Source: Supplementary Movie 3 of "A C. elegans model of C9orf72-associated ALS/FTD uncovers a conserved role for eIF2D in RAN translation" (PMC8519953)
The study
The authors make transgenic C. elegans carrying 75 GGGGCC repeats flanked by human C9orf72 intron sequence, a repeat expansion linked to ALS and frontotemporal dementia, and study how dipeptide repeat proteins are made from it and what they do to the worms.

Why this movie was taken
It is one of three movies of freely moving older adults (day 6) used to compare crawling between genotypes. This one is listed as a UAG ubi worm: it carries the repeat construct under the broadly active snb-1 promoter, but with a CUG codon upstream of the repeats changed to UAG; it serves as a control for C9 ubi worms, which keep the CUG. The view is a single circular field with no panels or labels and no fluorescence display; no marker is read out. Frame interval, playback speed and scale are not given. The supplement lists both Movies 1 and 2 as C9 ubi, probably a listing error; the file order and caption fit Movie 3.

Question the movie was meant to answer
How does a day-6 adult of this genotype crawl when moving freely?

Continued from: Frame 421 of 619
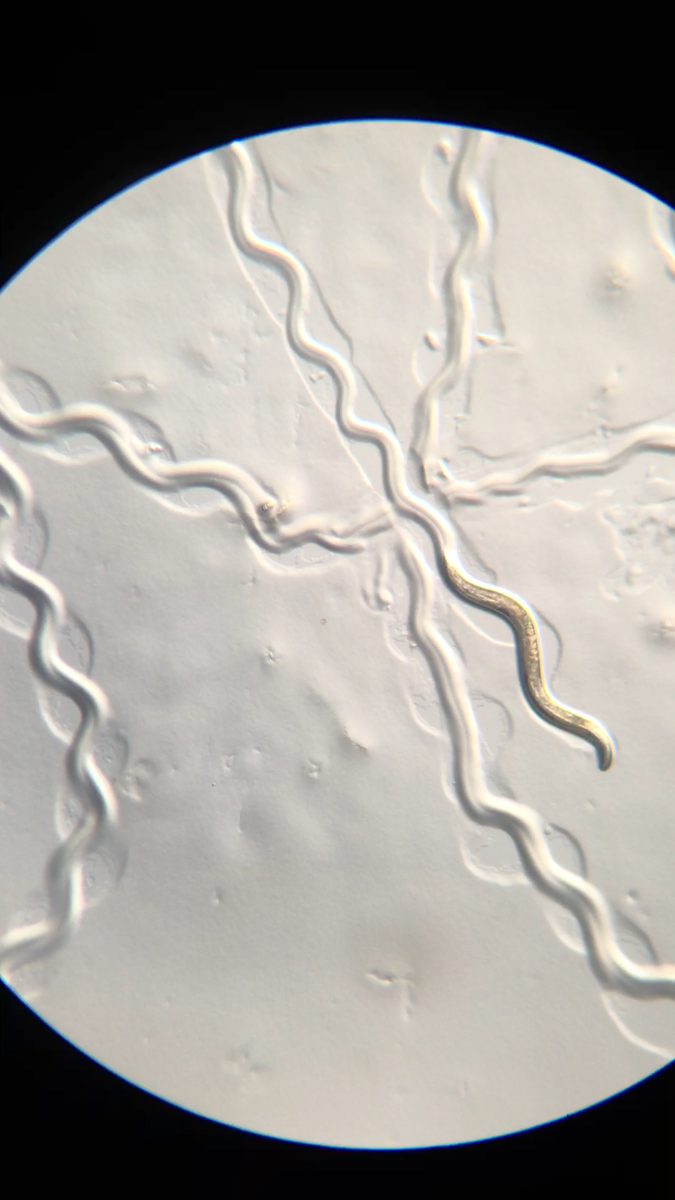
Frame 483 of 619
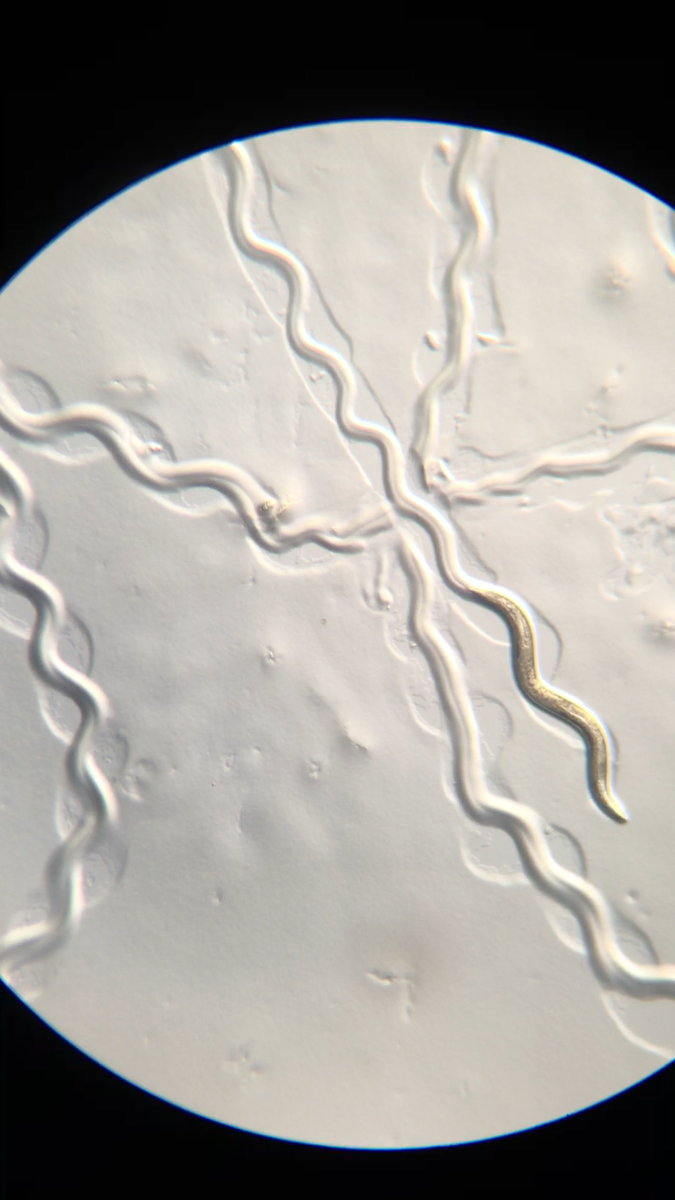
The worm carries its last head bend through to completion and then begins the next switch, still crawling forward. The muscle that made the hook keeps shortening as the head advances until past mid-interval, but the nose does not curl smoothly: its tip flicks inward and straightens again two or three times on the way. These small, quick movements sit on top of the slower bend and never change its side, as expected of foraging movements. The head then gives up the bend: it straightens and its tip turns outward to the opposite side. The hook stays behind the head as a rounded body bend, which supports reading it as part of the crawling rhythm. The new deflection grows slightly, consistent with opposing head muscle taking over, but it could still be a brief nose movement like those that swung back before.

The tail keeps withdrawing along its groove and the body advances about a seventh of its length, close to the recent pace per frame, with no reversal. Forward drive and tailward passage of bends therefore look stable since the earlier near-halt, making a progressive motor failure within this recording less likely.

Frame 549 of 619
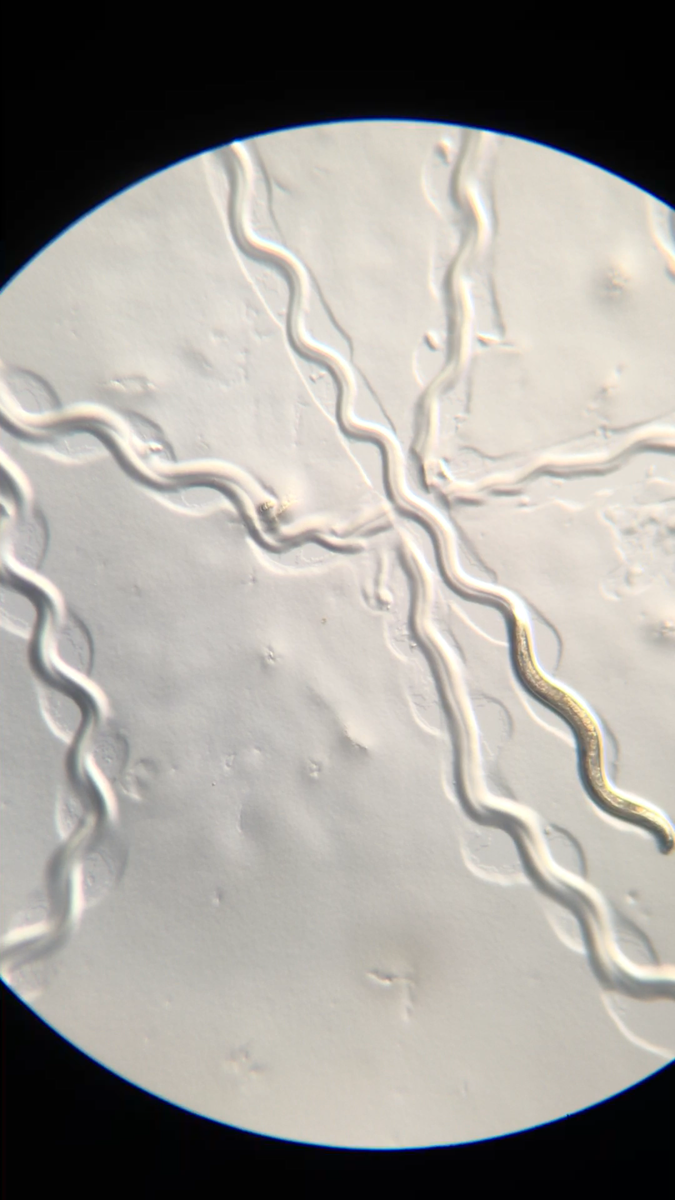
The worm completes the head switch left open in the last note and begins the next one, still crawling forward. The outward deflection deepens into a hook, and the anterior body then feeds into it. That makes it a true crawling bend rather than a brief nose movement. On the way, the tip dips to the opposite side, swings back and extends; only then does the opposing muscle curl it down into a hook that is still deepening. Such a dip and return has now come before several switches, which fits small foraging movements laid over a slower rhythm, although early, incomplete activation of the opposing head muscle remains possible.

The tail withdraws and the body advances about a sixth of its length, close to the recent pace, without a reversal. The bend behind the head again settles inward, leaving an arc outside it, so this slip looks like a regular part of each cycle. The head now reaches the edge of the recorded field, so the end of this hook may be partly hidden.

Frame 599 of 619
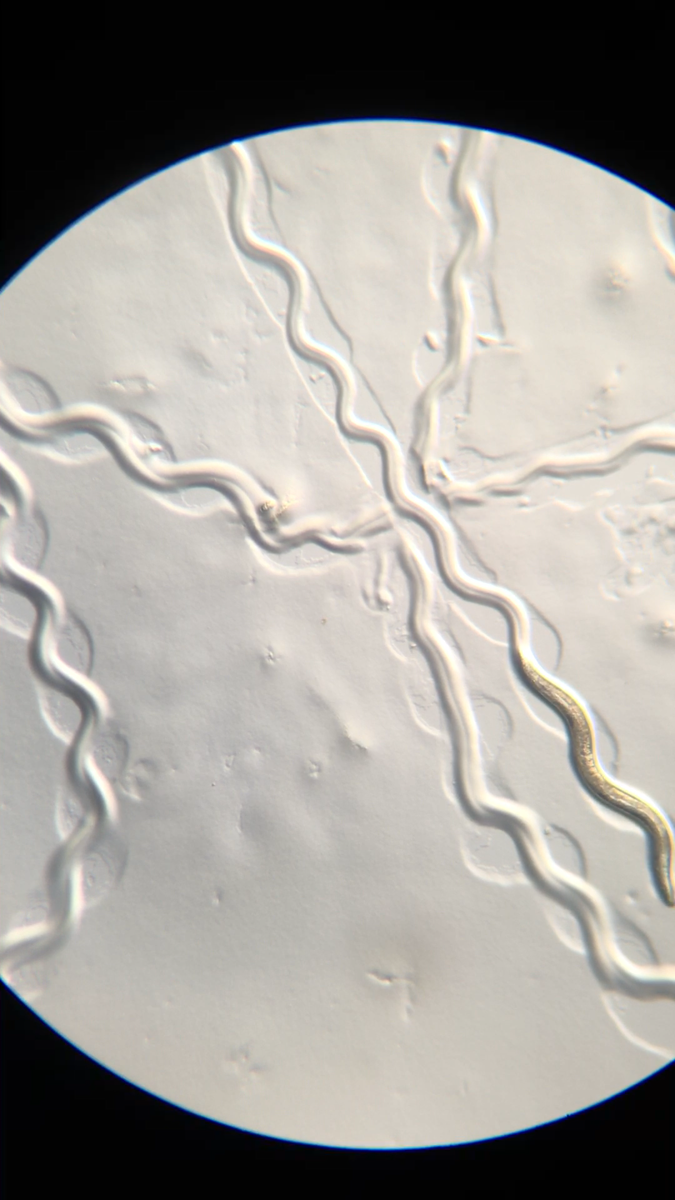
The worm completes the head bend begun in the last note, still crawling forward, and may now be starting to release it. Muscle on the inner side keeps shortening until the tip curls sharply inward around mid-interval. The tip then quickly uncurls while the rounded bend stays behind it and the anterior body feeds in. The hook was therefore a true crawling bend, and the sharp curl was probably a brief extra contraction of the foremost head muscle, like a nose movement laid over the slower rhythm. By the end the head is nearly straight, with its tip tilted slightly outward. That could be the next switch or another pause, and the field edge crowds the head too closely to decide.

The tail withdraws and the body advances about a seventh of its length, close to the recent pace, without a reversal. The bend farther back again settles inward, leaving an edge outside it. Forward drive and alternation in this day-6 control thus persist, though one animal cannot establish a genotype difference.

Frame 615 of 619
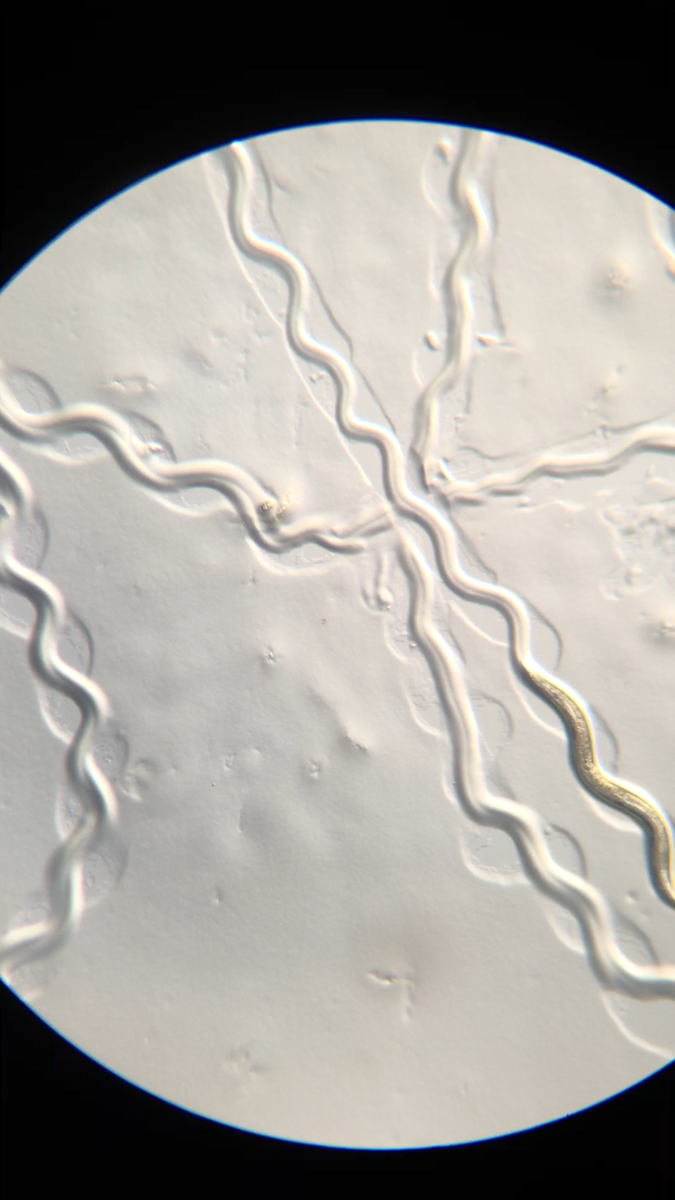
The worm keeps crawling forward, and its outward head tilt persists long enough to favour the next switch over another pause. The tip does not swing back before it passes out of view; the part of the head still visible then follows the same outward line. Release of the muscle that made the last hook, with the opposing muscle starting to shorten, would produce this, but the tip is now hidden, so a brief nose movement that later reversed cannot be excluded.

The tail slides a little farther along its groove and the older bends barely shift on the agar, so the wave is still passing tailward. The advance is only about a twentieth of the body length, but over far fewer frames, so the pace is roughly held. Across the recording this day-6 control came close to stopping only once, then settled at roughly two thirds of its initial pace, with no reversal or loss of alternation; whether it outperforms C9 ubi worms needs measured comparison across many animals.

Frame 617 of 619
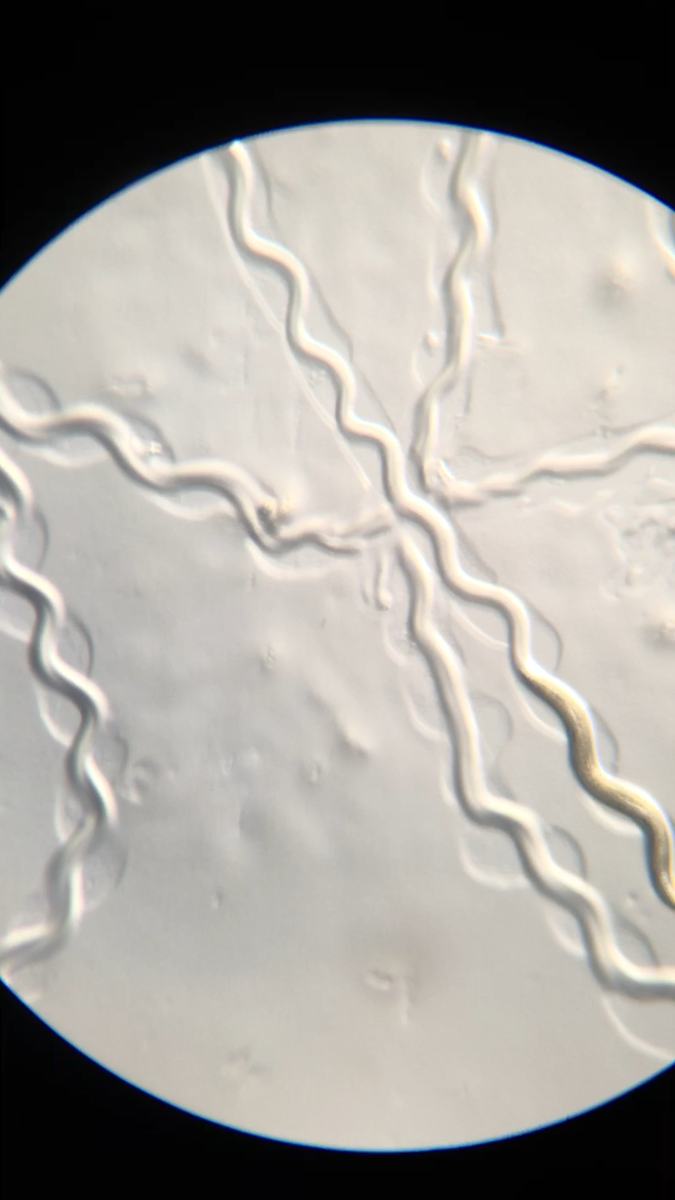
The worm shows no resolvable change in posture or position. Its alternating bends stay in their groove, and its tail lies at nearly the same point. Two frames is too short to call this a pause: at the recent pace the body would advance well under a hundredth of its length, less than can be read here. The wave of muscle contraction is therefore probably still running, but this interval neither supports nor weakens that.

The granular texture inside the body, probably intestinal granules, fades only because focus shifts, since the grooves and agar soften too; it is not a change in the tissue. The head remains out of view, so whether its outward tilt became a full crawling bend stays unresolved. The visible body still holds opposed bends without a coil or limp segment, so the earlier reading of preserved coordination in this control animal stands.

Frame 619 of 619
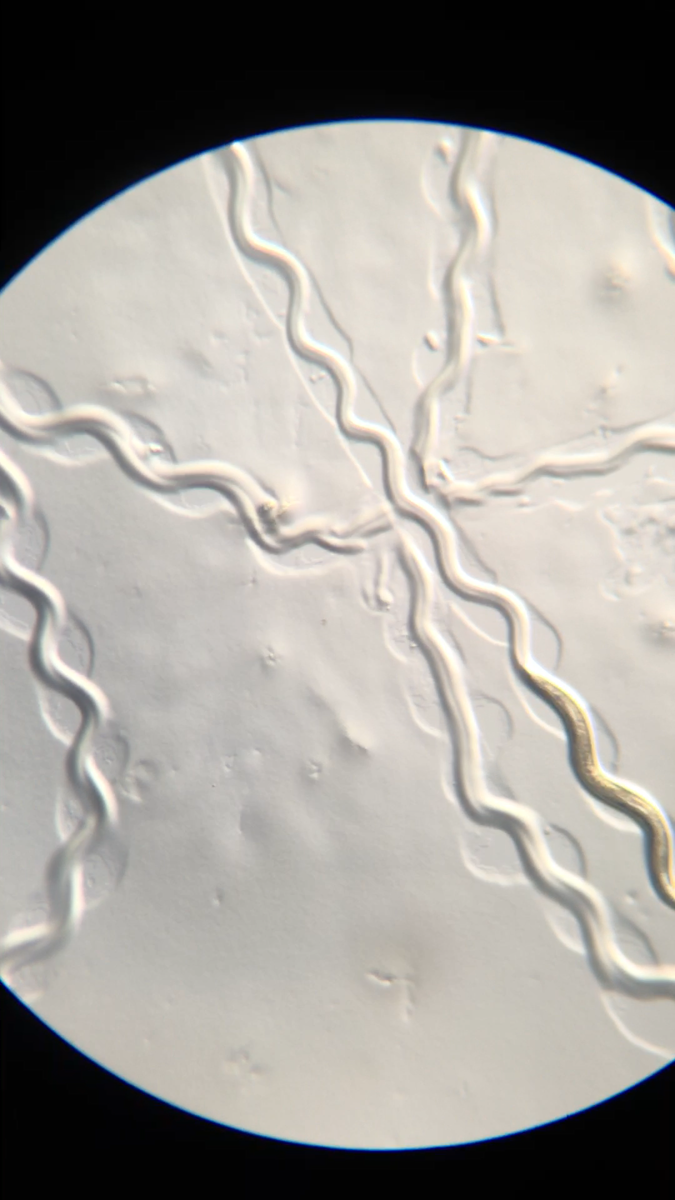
The worm again shows no resolvable change in posture or position: its visible bends remain in the groove and its tail end has barely moved, as expected over two frames at its recent pace. Muscle contraction is probably still travelling tailward, but this interval cannot test that. The granular texture inside the body partly returns as focus sharpens, together with detail in the agar, which supports the last note's view that its fading was not a change in the intestine or other tissue.

The movie ends with the head out of view, so its last switch stays unresolved. What it does show is a day-6 control that crawled forward throughout the followed intervals, alternated its head bends and passed them along the body, with one brief near-halt. Its motor circuit and muscle were therefore functional enough for sustained crawling, but neither dipeptide production nor any difference from C9 ubi worms can be inferred from this animal alone.

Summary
C. elegans crawls by alternately shortening dorsal and ventral body-wall muscle. Known circuits pair cholinergic excitation with GABAergic inhibition of the opposite side, and B-type motor neurons under AVB drive forward movement. New bends start at the head and pass tailward, probably helped by stretch feedback (in other work SMDD neurons sense stretch from head muscle, PMC6010301), and the agar turns the wave into thrust.

This day-6 control crawled forward throughout. Times can be given only in frames. From frames 1 to 65 it entered a junction of old tracks and hooked its head across it. Between frames 65 and 549 its head switched sides eight times, at a steady spacing of about 60 to 70 frames, and each sustained hook became a body bend. It nearly stopped at about frames 120–160 while the head kept alternating, then resumed; later intervals ran mostly at about two thirds of the initial pace. It covered about 1.7 visible body lengths. The bends crept slowly tailward on the agar as the body slid through them, so the tail followed a shallower path than the head had swept. The head met the field edge by 549, so a probable last switch near 615 was unresolved.

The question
This UAG ubi worm crawled with sustained, coordinated forward waves, without reversal, coiling or paralysis. The movie answers the question partly: it shows clearly how this one animal moved, but without a time base or scale it gives no absolute speed. Frames 1, 173, 371 and 549 show the advancing body and alternating bends; 121–161 contain the near-halt. By 619 the head is hidden, though the rest of the body still holds opposed bends. The two companion movies do not settle the comparison: in one the worm crawls forward steadily, in the other it stays nearly in place and casts its head widely, on a much rougher surface. Both are listed as C9 ubi, perhaps in error. Whether the genotype preserves crawling needs many animals measured on the same surface beside C9 ubi and non-transgenic worms. The movie also cannot show whether the UAG change reduced dipeptide production.

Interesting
Several head switches followed a brief opposite dip that swung back (223–265, 371–421, 483–549), and the nose also flicked while a bend was being held (421–463). These may be foraging movements or, for the dips, aborted switches. I am fairly confident of the movements, but not their cause. Fast head tracking with calcium imaging or silencing of RMD and SMD neurons could separate them.

The head and neck swing wider than the final body path, by up to about a body width, leaving arcs outside the bends (from 65–103 onward). This could reflect a large head bend settling into a shallower wave, with local slip. I am fairly sure the body itself shifts, though a receding fluid film could mark the arcs. Midline tracking on agar of different stiffness and wetness would test what sets the slip.

The near-halt (about 120–160) came while the body lay across old tracks, yet crawling resumed with the body still across them. It could be a response to touch or residual chemicals, or spontaneous variation in forward drive that spared the head rhythm. Confidence is low from one event. Repeated crossings of fresh, washed and artificial grooves would help.

